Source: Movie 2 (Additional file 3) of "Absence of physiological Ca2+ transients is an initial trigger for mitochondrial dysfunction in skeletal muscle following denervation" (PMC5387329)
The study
The authors cut the sciatic nerve in one hind limb of adult transgenic mice (2.5–3 months old), perform a sham operation on the other limb, and 24 h later isolate single living fibers from the flexor digitorum brevis (FDB), a foot muscle, to study mitochondrial function by live imaging.

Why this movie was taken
It is the sham control. The nerve was exposed but not cut. The fiber expresses mt-cpYFP, a fluorescent sensor targeted to mitochondria; the authors use its brightness changes as a readout of mitochondrial metabolism related to reactive oxygen species (its sensitivity to pH is debated). Green is taken to be mt-cpYFP fluorescence; the paper used alternating 405 and 488 nm excitation and does not say which is displayed. Single panel, one fiber, confocal, 40x water objective, room temperature (23 °C). 100 frames, 1 s per frame. No scale bar or clock is visible.

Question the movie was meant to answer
Does mt-cpYFP fluorescence change over about 100 s in a sham-operated fiber and, if so, where, over how large an area and for how long?

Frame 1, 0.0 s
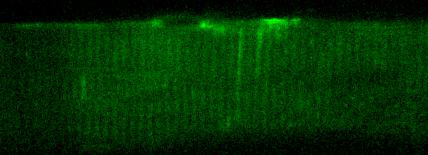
This is a living FDB muscle fiber, a single long multinucleate cell whose mitochondria supply ATP for contraction and calcium pumping. In mouse fast fibers, intermyofibrillar mitochondria are known to lie mostly in the I-bands beside the Z-lines, close to calcium release sites, while others cluster under the sarcolemma, often near nuclei and capillaries. The faint cross-striations here fit that sarcomere-locked arrangement, and the strongly fluorescent patches along one fiber edge are probably subsarcolemmal clusters.

mt-cpYFP sits in the matrix. In other work, single mitochondria or small connected groups brighten abruptly for some seconds (mitoflashes), usually with a transient loss of membrane potential; whether the sensor then reports superoxide, matrix alkalinization or both is disputed. With the nerve exposed but uncut, this fiber sets the baseline for judging what 24 h of denervation does.

At the start, most of the network is uniformly dim, with evenly spaced striations and no sign of contraction or damage. A few narrow transverse rows stand out: two reaching inward from the edge clusters, and a short isolated one deeper in the fiber. They could be mitochondria already flashing, or ones with denser packing or more sensor; only their change over time can tell.

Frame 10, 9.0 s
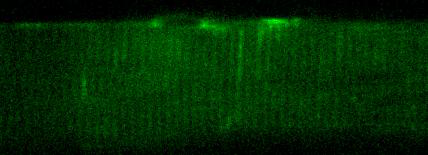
The fiber's mitochondria show no abrupt change over these 9 s, only a slow, shared dimming. The subsarcolemmal clusters keep their positions but lose roughly a tenth of their signal, and the ordinary network between them dims by nearly as much. The sarcomere-locked striations do not shift, so the fiber is not contracting.

The long transverse row, the one beneath the neighbouring edge cluster and the short isolated row all persist. That argues against flashes lasting a few seconds: in mouse muscle in vivo a mitoflash typically peaks in about 3 s and spends about 8 s above half-maximum (PMC4589561). Mitochondria with more sensor or denser packing fit, and so does slow recovery from an event that began before recording. Bleaching probably contributes to the shared dimming, since even the plain network takes part.

A pair of short intermyofibrillar rows between the isolated row and the edge clusters also stands slightly above its surroundings. It was already there at the start and has not grown, so it is not a flash onset.

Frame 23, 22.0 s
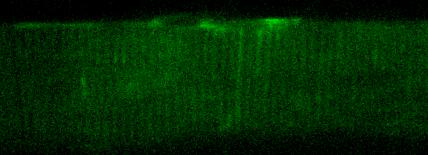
A small group of intermyofibrillar mitochondria deep in the fiber has abruptly changed its matrix state. At 10 s mt-cpYFP there rises by about a quarter from one second to the next, over a patch roughly two rows wide, while the mitochondria around it keep dimming slowly. The patch then holds, still raised at 22 s. Its fast, local onset looks like a small mitoflash, though its blurred outline suggests that some of the group lies out of the focal plane. A focus change should have altered the neighbours too. If it is a flash, recovery is slow.

The rest of the network only fades. The long transverse row loses contrast gradually, and the subsarcolemmal clusters, the pair of short rows and the plain network dim as well, while the isolated row changes least. The fading is all in one direction and nothing shifts sideways, so bleaching, perhaps with slow decay of an earlier event in the long row, explains it more simply than focus drift. The striations hold their register, so the fiber is still at rest.

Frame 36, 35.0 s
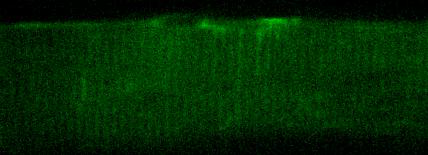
The mitochondria produce no new flash: over these 13 s no group brightens abruptly, so matrix conditions seem stable across most of the network. The small patch deep in the fiber stays above its surroundings, so its change at 10 s was not a brief flicker.

Slow fading continues in the structures that were bright at the start. The long transverse row has lost about 40% of its excess over the plain network, and the subsarcolemmal clusters about 30-40% of theirs. The pair of short rows sinks toward the background, the isolated row weakens, and the row beneath the adjoining cluster holds nearly steady. The plain network has stopped dimming by the end of the interval, so simple uniform bleaching fits poorly. Slow recovery of mitochondria that were already disturbed before recording would fit, as would faster bleaching or slight focus change in these structures; fluorescence alone cannot choose between them.

The subsarcolemmal mitochondria flank a dark, lens-shaped bulge with a thin fluorescent rim. It is probably a myonucleus, which excludes the sensor, with mitochondria gathered at its poles; a satellite cell is less likely but possible without a nuclear stain.

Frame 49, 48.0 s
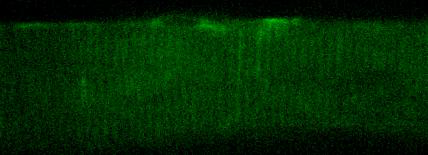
The mitochondria remain close to a steady state through most of this interval. The long transverse row, which had been fading, now keeps a low, level contrast with frame-to-frame flicker and does not brighten again. An early fall that levels off is compatible with recovery from an event begun before recording, ending at a row that is still somewhat brighter than its neighbours because of denser packing or more sensor. Bleaching could give a similar curve.

The row beneath the adjoining subsarcolemmal cluster and the short isolated row persist, and the small patch deep in the fiber stays raised. If the patch was a flash, its mitochondria have not recovered nearly 40 s after onset.

In the last two seconds the larger of the clusters at the poles of the probable nucleus brightens slightly, by less than a tenth at 48 s. That is only a possible onset so far. The sarcomere-locked striations keep their register, so the fiber is still at rest.

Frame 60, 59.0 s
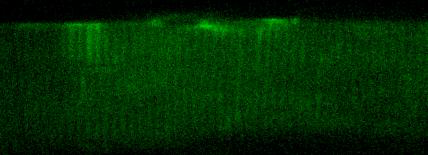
Two groups of mitochondria have changed their matrix state in turn. The first is the larger cluster at one pole of the probable nucleus. From about 48 s its mt-cpYFP climbs over some 5 s to a peak at 53-55 s, about 40% above its earlier level, with a fainter rise in the rows beneath, and by 59 s it has lost about a third of that gain. Rise and early decay in one place, while the next cluster along the edge does not join in, mark this as a mitoflash with roughly the time course known from mouse muscle (PMC4589561).

The second lies beyond the nucleus's opposite pole. It stirs from 57-58 s, and by 59 s mt-cpYFP has risen in a short stretch of the subsarcolemmal layer and in several neighbouring transverse rows, reaching about a third of the way across the fiber. The striations hold their register and the isolated row just deeper does not join, so contraction or focus drift fits poorly. Subsarcolemmal and intermyofibrillar members rise together, strongest in the middle rows, which suggests electrical or physical coupling.

The fiber between the two groups shows no comparable rise, so nothing here shows one triggering the other. Whether the sensor reports superoxide, matrix alkalinization or both cannot be told.

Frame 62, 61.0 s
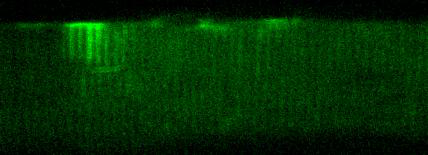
The second group of mitochondria is still in the rising phase of its flash, and more of the network is being recruited. By 60 s the subsarcolemmal stretch and its first transverse rows brighten strongly, and by 61 s the subsarcolemmal mitochondria rival the brightest middle rows. On the side toward the probable nucleus, about three weaker rows follow a second or so later: the middle rows slow their rise by 61 s while these are still climbing. Recruitment is therefore staggered along the fiber, as if the change were passed from row to row, although separate triggers a second apart cannot be excluded.

A short band running along the fiber also lights up with the middle rows, just beyond their inner ends. It is probably one or a few longitudinally oriented mitochondria, a form described in these muscle fibers and often part of large flash clusters (PMC2946926). The rows still end at a similar depth, which suggests a limit of connectivity rather than freely diffusing signal.

Meanwhile the cluster that flashed at the far pole of the nucleus keeps recovering, and by 61 s has lost about half of its gain. The isolated deeper row changes little, and the fiber does not contract.

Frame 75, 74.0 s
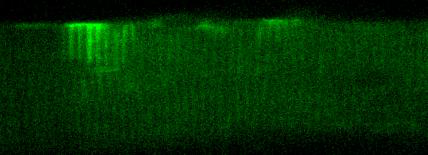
The recruited mitochondria are holding their altered matrix state rather than recovering, so the large event has passed from a fast rise into a plateau. Its last growth is over by 62-63 s, when the rows toward the probable nucleus reach full brightness and one more short row there has joined, making about nine rows. After that its boundary stays fixed, which fits spread through connected mitochondria up to a gap in the network better than a diffusing signal.

By 74 s, about 15 s after onset, the rows have lost only a few percent of their gain, the subsarcolemmal stretch slightly more, and the longitudinal band almost nothing. Flashes in mouse FDB fibers have a half-width near 8 s in other work (PMC2946926), so this one is unusually long; the cause of the sustained state is not reported by this sensor.

Other mitochondria behave differently. The cluster at the nucleus's far pole returns close to its level before its own flash by about 70 s. From 60-63 s a broad, diffuse glow rises around the outer end of the largest edge cluster and stays. It spreads slightly beyond the fiber's outline in this plane, so it is probably a flash in mitochondria just out of focus. The fiber does not contract.

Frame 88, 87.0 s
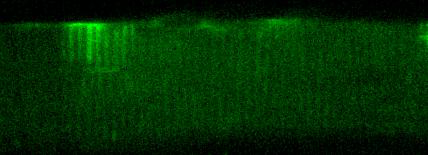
Another group of mitochondria has now flashed, at the far end of the imaged fiber near the same sarcolemma. It is absent at 74 s, faint by 76 s and at full strength by 77-78 s, then holds through 87 s. Its brightest part runs along the fiber, with weaker signal on either side, but the field cuts it off, so its full area is unknown. The fiber between this group and the glow around the largest edge cluster stays at baseline, which argues against a spreading wave; separate local triggers are more likely.

From 81 s a much smaller spot, about one short row, brightens by roughly half near the opposite edge and persists. It is probably a flash in one or a few mitochondria.

The large territory is recovering slowly: by 87 s, 28 s after onset, its rows have lost roughly a tenth to an eighth of their peak gain, the brightest row among them, and the subsarcolemmal stretch about 15%. Its boundary has not moved. The glow at the largest edge cluster also weakens a little. These slow decays contrast with the nuclear-pole cluster, which had already recovered, so mitochondria in one fiber differ in how long they stay disturbed. The fiber remains at rest.

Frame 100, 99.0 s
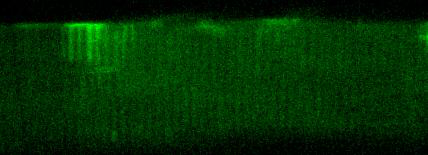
The mitochondria are still recovering slowly, and no new group flashes before the recording ends. In the large territory the subsarcolemmal stretch, the brightest row and the weaker rows have each lost a similar share, about 15-20% of their peak gain, 40 s after onset, and the longitudinal band slightly less. The boundary remains fixed. Such proportional decay suggests that the rows share one recovery process and differ in brightness mainly because some contain more sensor or more mitochondria. Restoration of potential, matrix pH or redox balance could each set this slow pace.

The group at the far end has hardly begun to recover: about 23 s after onset its brightest part keeps almost all of its gain and the flanking parts about nine tenths. The small spot near the opposite edge is undiminished, and the patch deep in the fiber that brightened at 10 s is still raised. The glow around the largest edge cluster has fallen by about a quarter.

This sham fiber thus produces several local events without contraction. Only the flash at the nuclear pole rises and recovers within the recording; for the others, durations are minimum values, and one fiber cannot establish a normal flash rate.

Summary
In this resting fiber, mitochondria work in local groups, each able to change its matrix state while most of the network stays near baseline. Intermyofibrillar mitochondria lie in rows locked to the sarcomeres, and others cluster under the sarcolemma, some beside a probable nucleus.

Six groups brightened. At 10 s a small patch deep in the fiber rose by about a quarter and stayed raised. From 48 s the cluster at one pole of the nucleus rose about 40%, peaked at 53-55 s and recovered by about 70 s. From 57-58 s a large territory joined a subsarcolemmal stretch to transverse rows, was complete by 62-63 s, and kept 80-90% of its gain to the end. A diffuse glow, probably out of focus, rose around the largest edge cluster at 60-63 s. A group cut off by the field edge rose at 75-77 s, and a one-row spot near the opposite edge at 81 s; both persisted. The fiber did not visibly contract. mt-cpYFP cannot say whether superoxide, alkalinization or both caused the rises.

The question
Yes, mt-cpYFP fluorescence changes, but locally. The movie answers partly: occurrence and place are clear, while most durations are minimum values. The nuclear-pole flash is the only one seen from rise to recovery, and stays above half-maximum for about 8 s, close to published averages (PMC4589561, PMC2946926). The large event covers about nine rows and reaches about 40% of the visible width, some 6% of the visible fiber area. If rows are one 2 µm sarcomere apart, that is about 17 µm along the fiber, but there is no scale bar. It lasts at least 40 s. The group at the field edge has unknown area and lasts at least 23 s, the spot at least 18 s, the glow at least 36 s and the deep patch, about two rows wide, at least 89 s. Comparison with denervation needs more fibers.

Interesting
First, subsarcolemmal and intermyofibrillar mitochondria flashed as one territory with a fixed limit; rows toward the nucleus rose about a second after the middle rows, and all decayed in similar proportion. This could mark an electrically or physically coupled unit. I am fairly confident of the shared territory, less of the coupling. Imaging TMRM with mt-cpYFP, then photoactivating matrix GFP or reconstructing the same site by electron microscopy, would test it.

Second, most of the rows and clusters bright at 0 s faded over tens of seconds, and lost more than the plain network, which soon levelled off. Slow recovery from events before recording is possible; bleaching or slight focus change remains plausible, and confidence is low. Longer ratiometric recording with a reference dye in z-stacks would decide.

Third, recovery differed within one fiber: the nuclear-pole cluster recovered in about 15 s after its peak, while the large territory had barely begun after 40 s. Local differences in restoring potential or pH are a guess. TMRM and a matrix pH sensor, with cyclosporin A to test the permeability transition pore, could separate causes.

